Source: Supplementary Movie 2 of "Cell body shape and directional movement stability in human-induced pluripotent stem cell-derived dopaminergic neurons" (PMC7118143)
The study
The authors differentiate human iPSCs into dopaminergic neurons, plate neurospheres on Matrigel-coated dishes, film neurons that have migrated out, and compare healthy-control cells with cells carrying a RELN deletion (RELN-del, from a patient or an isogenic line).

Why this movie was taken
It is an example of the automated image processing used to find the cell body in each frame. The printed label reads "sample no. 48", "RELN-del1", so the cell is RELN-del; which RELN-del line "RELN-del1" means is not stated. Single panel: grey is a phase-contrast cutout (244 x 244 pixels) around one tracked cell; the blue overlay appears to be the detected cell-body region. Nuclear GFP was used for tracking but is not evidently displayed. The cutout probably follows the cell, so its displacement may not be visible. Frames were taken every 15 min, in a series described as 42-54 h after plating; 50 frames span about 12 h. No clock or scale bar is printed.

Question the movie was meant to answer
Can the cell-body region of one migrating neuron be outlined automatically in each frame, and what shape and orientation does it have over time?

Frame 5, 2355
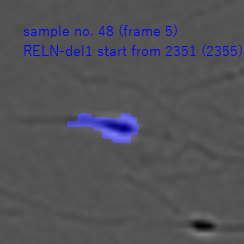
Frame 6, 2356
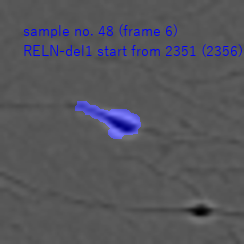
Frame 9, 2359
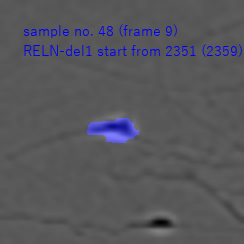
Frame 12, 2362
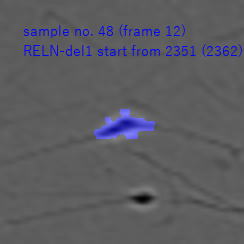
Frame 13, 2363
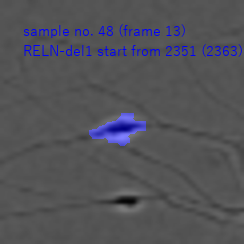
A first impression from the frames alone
The leading neurite changes direction first and the soma axis follows about 15-60 min later. Seen: in frames 5-6 the leading neurite is near level. By frame 8 it slopes the opposite way from the soma, so cell and neurite form an arch. The soma levels at frames 9-10 and matches the new neurite slope only at frame 12. A similar order recurs at frames 24-29, where the distal process bends toward the neighbour before the soma turns steeply. Frame 6 partly goes against this, because the soma swings while the distal neurite stays put. Established: migrating neurons usually steer through the leading process. Inference: soma angle may be a delayed, filtered readout of process direction, so 'directional instability' measured on the cell body could come from wandering tracks rather than a steering defect in the soma.

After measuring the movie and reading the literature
The nerve cell body follows its leading fibre
In one filmed human neuron, two hand-picked turns showed the forward fibre bending first and the cell body lining up with it 15-60 minutes later, but the delay is weak over the whole film, its cause is untested, and the cell body also swung without the fibre.

What could not be tested comes first. There is no label on the process, only one turning cell, and no perturbation; cause and any role of RELN are untested.

A migrating neuron usually sends out a process and then moves its cell body into it. The first reader saw this as a delay between neurite direction and cell-body axis. I measured both in every frame, leaving out the bright halo.

The order holds in 2 of 2 turns named, in one cell. In the first, the neurite slopes at 13-23 degrees at frame 8 while the body is at -22; the body reaches 0 at frame 9 and 21 at frame 12, then falls back to -11 by frame 14. In the second, the neurite passes 40 degrees at frame 26 and the body at frame 29, though frames 24-28 needed hand-guided tracing. Without hand-picking, the body turned toward the existing neurite direction in 6-7 of 8 large turns, some being returns from its own swings.

Over the whole film the delay is weak. The nearest segment and the body peak together (r = 0.88); farther segments peak one frame ahead. A no-delay simulation is unlikely to give this (p 0.006-0.026), but the circular-shift test is not significant (p = 0.14). The body also swings without the distal neurite at frames 6, 14 and 17.

Aligning frames on surrounding fibres suggests a cause for the first turn. The body moved toward this neurite in 10 of 11 large steps (17 of 22 usable), and the old neurite direction carried information about the next body angle (partial r 0.56, p 0.009). In two steps the fibre superposes while the body slides and turns. Against this, the prediction beat 'no change' in only 12 of 22 steps, 26 of 48 steps could not be aligned, one key step has two candidate shifts, and the neurite itself swung at step 7-8. For the second turn the only usable step goes the wrong way; a neighbour touching the process is a likelier cause.

The other movie, one control cell, has no neurite turn, so it neither repeats nor refutes this.

The source paper analyses body axis and smoothed tracks, never neurite angle; all six figures were viewed, but the supplementary figures were unavailable. That the body follows the process is known (PMC3356577; PMC6349407). What remains is a rough delay in two turns of one cell: an ordinary example, of low interest.

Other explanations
1. Zero lag (20%): neurite and soma share one slow direction, and soma noise makes apparent lags and returns toward the neurite. For: near segment peaks at lag 0; circular-shift p 0.14; events chosen by eye. Against: zero-lag simulation p 0.006-0.026 for mid and far over four assumed noise levels.
2. Pulling by a neighbour (20%, main candidate for event 2). For: at f23-28 a neighbour soma lies on or beside the process and the bend follows it; the sliding account is unsupported there. Against: no such contact in event 1. Force untested.
3. Wrong line or tracing error (10%). For: unlabelled phase contrast, crossing fibres, six hand-guided frames including most of event 2. Against: the line is continuous with the soma in event 1.
4. Cutout rotation, overlay or halo artefact (under 2%): surroundings superpose without rotation in the steps overlaid and core angles are threshold-stable.

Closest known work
Nearest: PMC3356577 (passages read): the leading process extends and the cell body 'subsequently follows'; under drebrin misexpression the turned process pre-empts the cell-body trajectory. Same order; differs in species, neuron type and manipulation; no soma-axis lag in the passages read. What is left as new: only a rough 15-60 min delay of soma axis behind neurite in two turns of one human iPSC neuron.
PMC6349407 (passages read): mouse midbrain dopaminergic neurons; soma moves along the leading process to the branch point; reelin signalling stabilises that process. No angular lag in the passages read.
PMC7642122 (passages read): nucleokinesis moves the body 'forward in the selected direction' in cortical interneurons.
PMC6052151 (passages read): same lab and RELN-del cells, wandering tracks, no neurite angles in the passages read.
PMC5331215 (passages read): drebrin and pathway choice; less close.

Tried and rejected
Blue-overlay shape as soma angle (halo lobes). Fully automatic tracing through f17 and f24-28 (jumped to crossing fibres). Autoregression: asymmetry partly expected from unequal noise (p 0.57/0.12/0.04). Frame-difference cross-correlation (too noisy). Continuous lab-frame trajectory: 22 of 48 registrations usable. My earlier wording that the cell led with this neurite for most of the film: narrowed, since after f27 only 4 of 6 usable steps go left. Sliding as the cause of event 2: dropped. Right-hand process: lag 0, no asymmetry, tracing not checked frame by frame. Control lag test: no turn. Literature search for a measured process-to-soma angular lag found none in a limited open index.

